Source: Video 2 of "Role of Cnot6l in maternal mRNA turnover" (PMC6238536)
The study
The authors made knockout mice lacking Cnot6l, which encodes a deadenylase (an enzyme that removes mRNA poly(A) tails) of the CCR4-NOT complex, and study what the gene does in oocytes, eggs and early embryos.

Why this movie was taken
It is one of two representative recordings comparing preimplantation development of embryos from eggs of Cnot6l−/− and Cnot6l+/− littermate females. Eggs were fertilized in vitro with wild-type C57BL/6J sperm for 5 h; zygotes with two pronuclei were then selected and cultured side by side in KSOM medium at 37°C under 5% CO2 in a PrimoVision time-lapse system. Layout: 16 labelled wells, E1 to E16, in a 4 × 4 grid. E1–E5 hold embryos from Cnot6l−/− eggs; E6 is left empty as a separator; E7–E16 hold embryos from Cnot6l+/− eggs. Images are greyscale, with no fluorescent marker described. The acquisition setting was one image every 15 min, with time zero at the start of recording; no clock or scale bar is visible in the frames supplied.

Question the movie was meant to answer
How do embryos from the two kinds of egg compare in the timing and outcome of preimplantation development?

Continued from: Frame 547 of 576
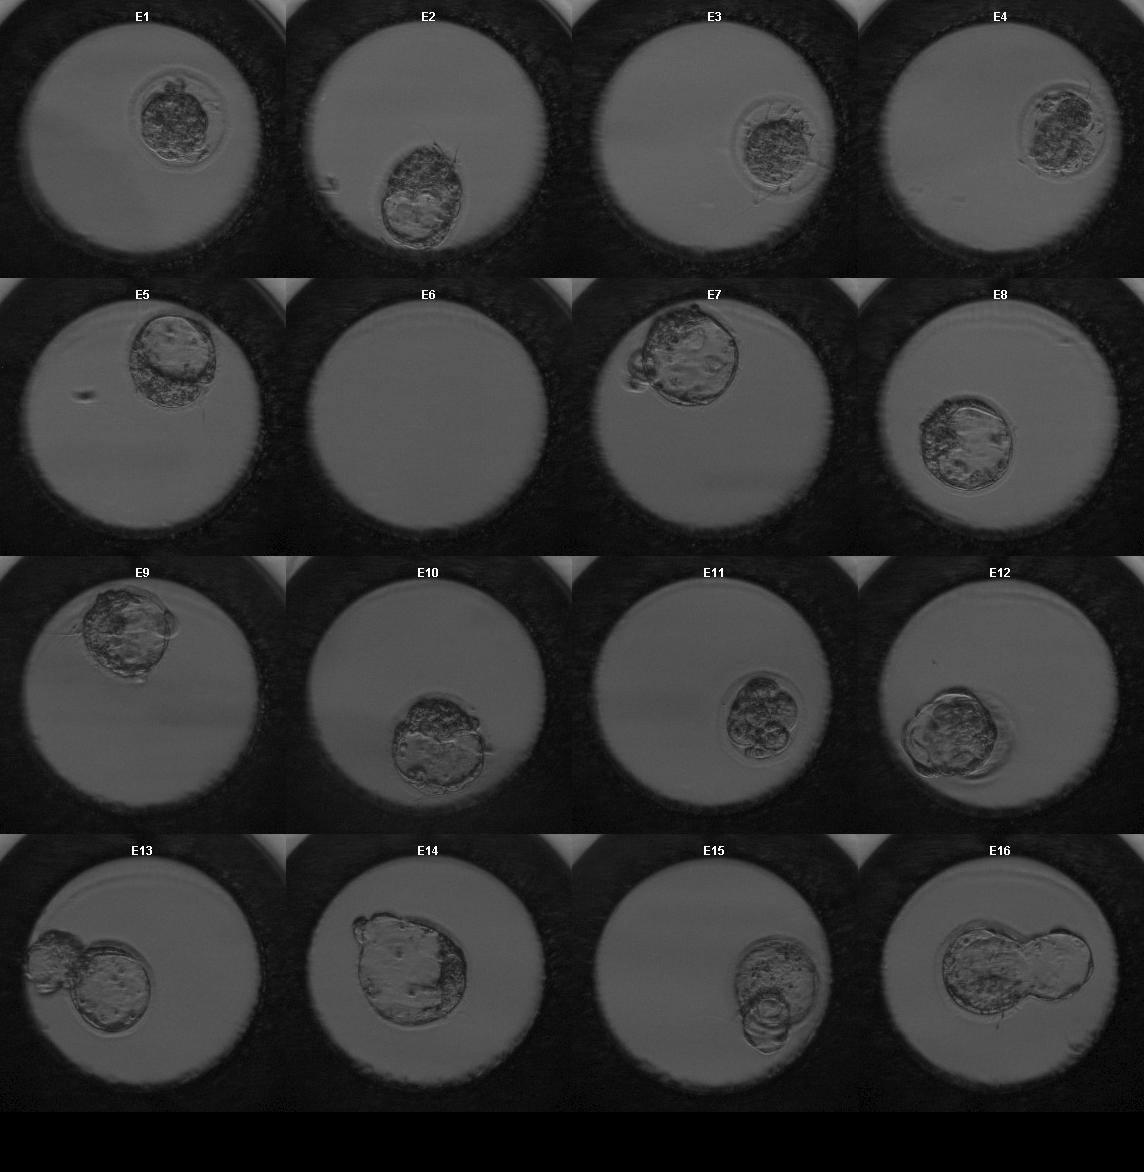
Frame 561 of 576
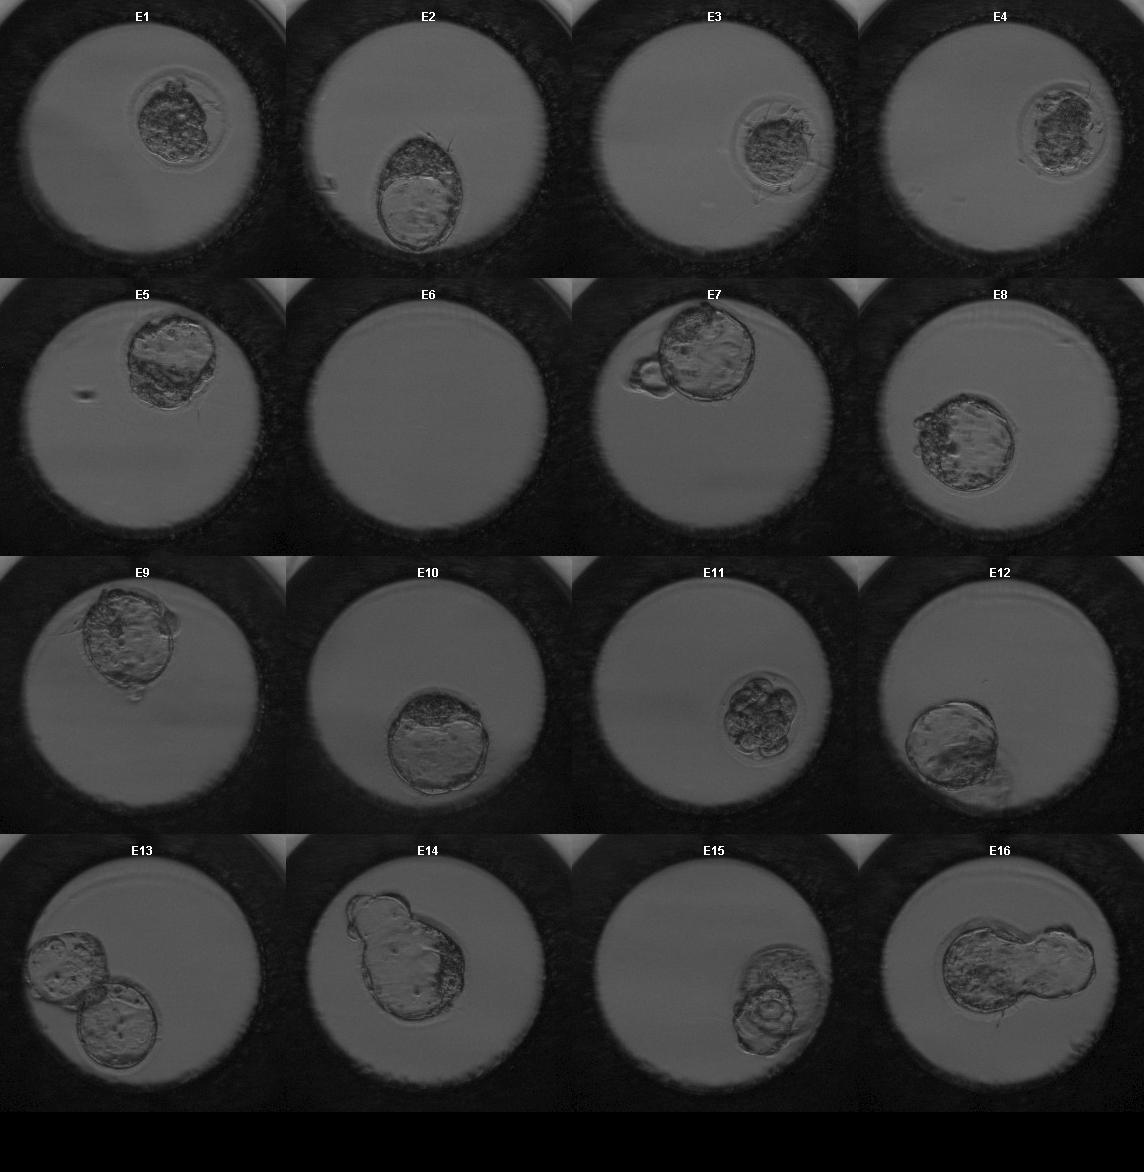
Hatching and cavity expansion continue together. E12 has largely left its shell: by 137.75 h a small, rounded embryo lies beside a pale, apparently empty zona, and by 140 h it has enlarged again. Fluid loss during the squeeze, then renewed pumping, would explain this. E13's lobed, dark protrusion inflates, mostly after 138.75 h, into a pale, rounded half about as large as the half still inside, so the emerged trophectoderm is also holding fluid. E14's corner becomes a sac while its main body narrows, as cells and fluid pass outward. E7's sac enlarges until 138.75 h, then shrinks, and E8 gains a small side bleb, perhaps early herniation.

From *Cnot6l−/−* eggs, E2's cavity expands to more than half the embryo beneath a dark cap, probably inner cell mass, so it is late but capable. E5's cavity border becomes less distinct, through partial leakage or rotation. E1, E3 and E4 form no cavity, and E11 stays lobed without one large cavity. E10 has refilled, showing full recovery from its collapse.

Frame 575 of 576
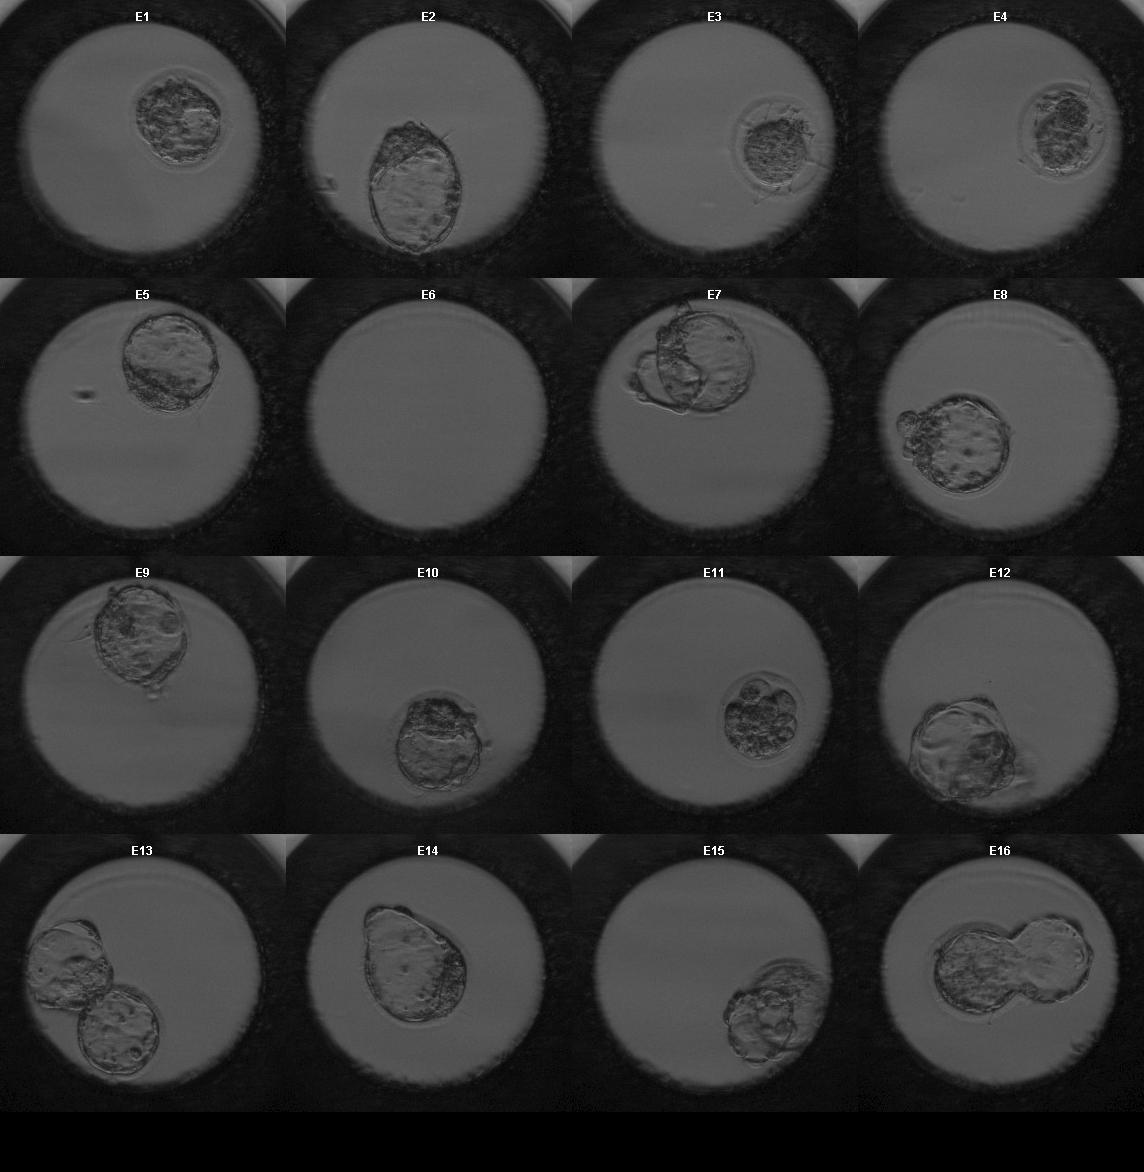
The *Cnot6l−/−*-derived embryos are still catching up as the recording ends. E5's cavity expands above a dark crescent, probably inner cell mass, and E2's enlarges too. E1, compact until now, swells from about 141.75 h and shows a pale pocket by 143.5 h, probably early cavitation, so counting it among the failures was premature. E3 and E4 never form a cavity.

In the other group, E10 collapses again between 141.25 and 141.75 h, with a small bleb outside its zona, then partly refills. E14's sac draws back by 141.25 h and its body rounds out, so herniation remains reversible. The emerged parts of E7, E15 and E16 grow, E8's bleb enlarges, and freed E12 keeps inflating. E11 still lacks one clear cavity.

Two clear blastocysts plus probable E1 among five, none visibly hatching, against nine of ten, many herniating, fit a maternal delay with some arrest. CNOT6L is therefore not essential for reaching blastocyst, but the small sample and the persistent overlap limit any stronger conclusion, and mRNA clearance was not seen.

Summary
A mouse zygote starts on stored maternal mRNAs and proteins. It must clear many of these mRNAs, activate its own genome, compact, and form a trophectoderm that pumps fluid into a blastocoel.

All 15 embryos were single cells until 13.5 h, some rolling in their wells, probably pushed by sperm, for the first 7 h. Thirteen cleaved at 14.25–19 h; E4 divided only at 73 h and E3 never did. Most embryos held two cells for about 33–38 h, and second divisions began at 47 h. Cells flattened into morulae between about 70 and 100 h, with some transient loosening. Cavities opened from about 106 h (E13), and trophectoderm pushed through zona breaches from about 116 h. E12 was largely out by 137.75 h. At 143.5 h, nine of ten heterozygote-derived embryos were blastocysts, against E2, E5 and probably E1 from knockout eggs. Times assume 15 min per frame. On that clock every stage in both groups is late against other IVF cultures, which reach two cells at 15.5–18 h and blastocyst at 82–84 h after insemination (PMC10646084), so the culture was slow or the true interval was shorter. mRNA clearance and genome activation are inferred from other work.

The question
Partly answered. First cleavage in E1, E2 and E5 (16.25–16.75 h) matched the heterozygote-derived embryos (14.25–19 h), but E3 and E4 failed or were very late, against ten of ten on time. At the second cleavage E2 kept pace (50.25 h), E5 lagged (57 h) and E1 lagged strongly (72 h); heterozygote-derived embryos divided at 47–55 h, except E11 at 63.5 h. In frame 501 (125 h) most E7–E16 embryos were expanding or herniating, while no E1–E5 embryo had a definite cavity. By frame 575 E2 and E5 had large cavities, E1 probably a small one, and none had visibly herniated. The companion recording (Video 1) points the same way: two of six knockout-derived embryos form expanded blastocysts, against nine of nine heterozygote-derived. This fits delay plus early failure after loss of maternal CNOT6L, which is not essential for blastocyst formation. The small numbers and slow E11 preclude a molecular cause.

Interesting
1. The knockout-derived lag enters at different steps: E4 at the first cleavage, E5 and E1 in the two-cell stage, and E2 only at cavitation. Lingering maternal transcripts might slow some eggs more than others; meiotic spindle defects reported in Cnot6l−/− oocytes (PMC7865253) could explain the early failures. Confidence is low. Single-embryo RNA sequencing, EU labelling of new RNA, chromosome counts and CNOT6L mRNA rescue would test this.

2. Blastocysts collapsed and refilled. E10 did so twice; the first time it lost its volume within an hour, began refilling after about five hours and was full again only after about 12 h. Transient junction opening, perhaps around trophectoderm mitosis, is likely; collapse is clear, its cause is not. Imaging labelled junctions and chromosomes with a fluid-phase dextran would test this, and could show whether collapse helps or hinders hatching.

3. E11 ended as several separately rounded bodies without a single cavity. They could be loosened cells, unmerged lumens, vacuoles or excluded cells. I lean toward loosened cells but am unsure. Membrane and ZO-1 staining with CDX2 would distinguish them.

